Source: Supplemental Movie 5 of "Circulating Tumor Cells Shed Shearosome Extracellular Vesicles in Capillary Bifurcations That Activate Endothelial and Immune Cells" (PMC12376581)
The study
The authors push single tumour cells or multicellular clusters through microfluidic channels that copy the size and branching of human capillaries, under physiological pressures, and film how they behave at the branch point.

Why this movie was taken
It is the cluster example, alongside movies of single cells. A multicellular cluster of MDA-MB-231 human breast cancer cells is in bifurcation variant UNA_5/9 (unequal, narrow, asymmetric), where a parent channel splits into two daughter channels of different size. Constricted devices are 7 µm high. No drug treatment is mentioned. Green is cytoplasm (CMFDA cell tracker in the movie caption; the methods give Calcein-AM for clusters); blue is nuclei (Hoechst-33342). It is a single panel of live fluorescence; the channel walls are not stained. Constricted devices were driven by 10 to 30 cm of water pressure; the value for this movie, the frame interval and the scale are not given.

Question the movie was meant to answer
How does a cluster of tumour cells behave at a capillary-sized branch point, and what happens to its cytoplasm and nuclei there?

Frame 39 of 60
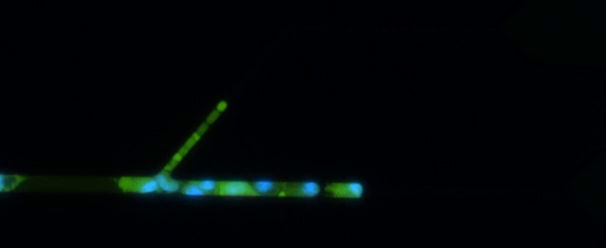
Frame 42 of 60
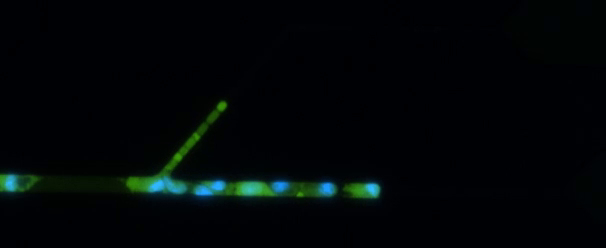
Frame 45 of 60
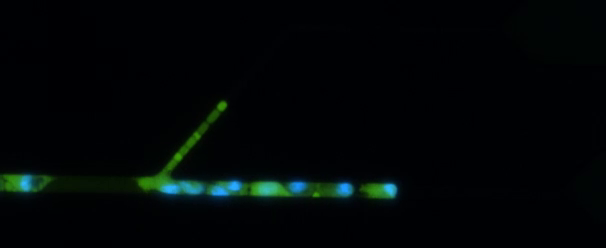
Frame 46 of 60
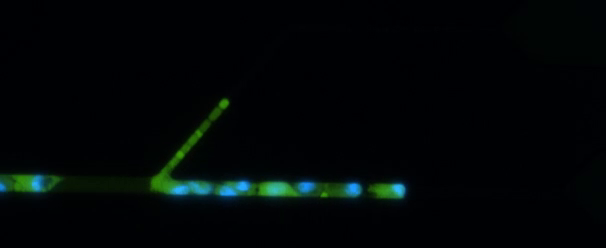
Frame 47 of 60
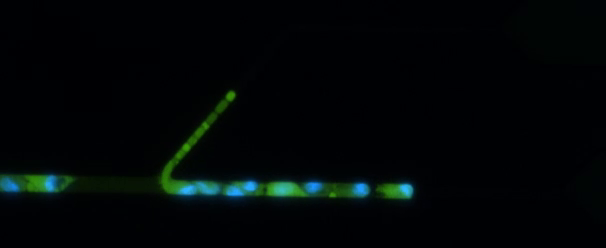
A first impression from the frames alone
The two branches take turns: the train runs while the strand stalls, then the strand surges while the train stalls. Seen: around frames 39-45 the train advances in the wider daughter while the strand in the narrow one is nearly stationary. From about frames 48 to 53 the nuclei in the wider daughter almost stop, while the strand and fragments race outward and the upstream group keeps coming. Both move again at frame 54, then both nearly stop. Inference: the occupied fork acts like a switch, with a nucleus covering the narrow mouth sending flow one way and the hooked tail holding the train sending it the other. If so, resistance set by the cells themselves, and not branch size alone, decides when cytoplasm is pulled off fast enough to break. A simple pressure change would tend to move both branches the same way, so it explains this poorly.

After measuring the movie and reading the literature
Cluster tail leaves fork; flow switches branches
In one filmed tumour-cell cluster, as its tail cleared a capillary-sized fork, the cells in the wide branch stopped while the cytoplasmic strand in the narrow branch surged away, with fluid from upstream filling in behind it.

This rests on one handover in one cluster, and no pressure, tracer flow or second cluster is available, so the cause is untested.

The event itself is real. In frames 40-46 the cells in the wide daughter advance about 6 px per frame while the strand in the narrow daughter is nearly parked (0.5 px per frame). Between frames 46 and 48 this reverses: the cells go from 8.5 to 0.8 and then to zero for frames 48-52, while the strand tip moves 6-26 px per frame and the upstream group keeps coming. Uneven frame timing cannot slow one branch and speed the other. But the branches do not take turns repeatedly: both accelerate in 44-47, both move at 53-54, and the graded correlation is not significant.

The proposed cause is partly right. That the two branches share one flow is supported: branch motions add up to the upstream motion (r=0.92, frames 2-37), although the sum falls short in frames 49-51. The nucleus is not the switch: the strand moves when nuclear signal at the narrow mouth is highest (frames 19-26) and is still slow after it has fallen (43-46).

What coincides with the reversal is the cluster's rear end reaching the narrow mouth. Parent fluid is faintly stained, and the gap behind the departing strand is filled with it from frame 51-52, while the wide branch ahead of the cells stays dark. So upstream fluid entered the narrow daughter. I infer that it had slipped round the hooked tail from frame 47 and that the train stopped because it lost driving pressure. Against this, stained fluid is first measured 3-4 frames after the surge, the strand begins to stir before the rear end arrives, and when the next group fills the fork the train moves only about 14 px and stops again. A tether by the hooked tail, severed at 53-54, remains a serious rival for the arrest.

None of five other movies shows the switch. In S1-S3 the narrow limb of a single cell withdraws late as the wide side advances. Hooked cells in S2 and S3 creep and accelerate, though the S2 cell nearly stalls in frames 4-10.

In the parts read, the paper reports cluster shedding counts and single-cell residence times, not this handover; Fig. S5A could not be opened. Resistance-driven path choice is already known for tumour clusters and neutrophils. What remains is the timing, seen once. Recorded pressure, beads and many clusters would decide it.

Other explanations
1. Hook as tether: the tail bent round the apex holds the train. For: arrest begins as the hook forms (47-48) and ends at 53-54 as it is severed; in S2 the straddling cell nearly stalls in frames 4-10 (nucleus about 0.1 px/frame, after about 2 in frames 1-3). Against: once only a thin hooked tail remains, the single cells in S2 and S3 creep and accelerate (2 of 2). They are single cells, not a train, so this is weak. It does not explain stained fluid in the narrow branch. As cause or co-cause of the arrest, 0.4.
2. Nucleus covering the narrow mouth (first reader). For: at 39-43 mouth nuclear signal is 66 and narrow share -0.03; share falls from 0.52 to 0.36 as signal rises from 35 to 81 (frames 10-19 to 19-26). Against: at the strongest signal (81) the strand still moves about 1.3 px/frame; at 31-37 signal is low (38) and share only 0.22; at 43-46 signal is 27 and share 0.09. Neither sufficient nor necessary; may contribute to the stall, 0.15 as main cause.
3. Common pressure change. Total flow does vary (both slow at 26-29) and both accelerate at 44-47, but one pressure cannot stop one branch and speed the other at 47-48. 0.03 as sole cause.
4. Separate outlet pressure or obstruction downstream in the wide lane. Not excluded; timing with rear clearance makes it less likely. The final stop at 55-60 keeps it open. 0.1.
5. Artefact (uneven interval, splice, drift). Opposite changes in one frame pair are not made by timing; no duplicate frames. 0.01.

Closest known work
Nearest: PMC13197843 (opened, passages; breast cancer clusters in microfluidic capillary bifurcations, 2026). Same: clusters and their parts leave mainly by the daughter of lower resistance, clusters come apart, shearosomes seen. Differs: counts of end paths and dissociation; no branch-by-branch speed or handover in the passages read.
PMC7220926 (opened, passages): neutrophils take alternate branches, partly because the first raises hydraulic resistance. Same: cell-made resistance biases the other branch. Differs: chemotaxis without imposed flow, successive cells.
PMC11480766 (opened, passages): states that lingering red cells in tight vessels can partly block a daughter entrance and send followers into the low-flow vessel. Same: occupant of the fork redirects. Differs: red cells, wide channels in its own tests.
PMC6750893 (not opened; abstract opening): red cells balance outflow velocities at forks.
PMC6187458 (not opened; abstract opening): droplet exit port switched by resistance.
From memory, untested: obstructed versus gap-open droplet breakup at T-junctions; a check gave no direct match.
What is left as new: the timing only, i.e. one cluster whose branch flows reverse as its own tail clears the fork.

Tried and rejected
Nucleus-at-mouth as the switch: rejected as main cause. The negative correlation between mouth blue signal and narrow share (frames 1-54 rho -0.48; 40-54 rho -0.83) is not used, because in the later frames signal drops as the cluster leaves; within frames 1-23 it is -0.37, p=0.09, and within 23-40 it is +0.14, p=0.59. Graded anti-correlation of branch speeds: not significant.
Tracker failures: distal strand at frames 1-4 and after 51; upstream at 52-53 (r 0.70); proximal-strand shifts at 48-53 mix the fixed hook with moving fragments; rear-edge tracker jumped at 40-43 and after 53 (44-49 checked on images); strand tip saturated at 55-60. S2 head tracker failed, so nucleus position and images were used. S1 was read only by kymograph, where the upper fork's last cell shows both limbs moving slowly the same way.

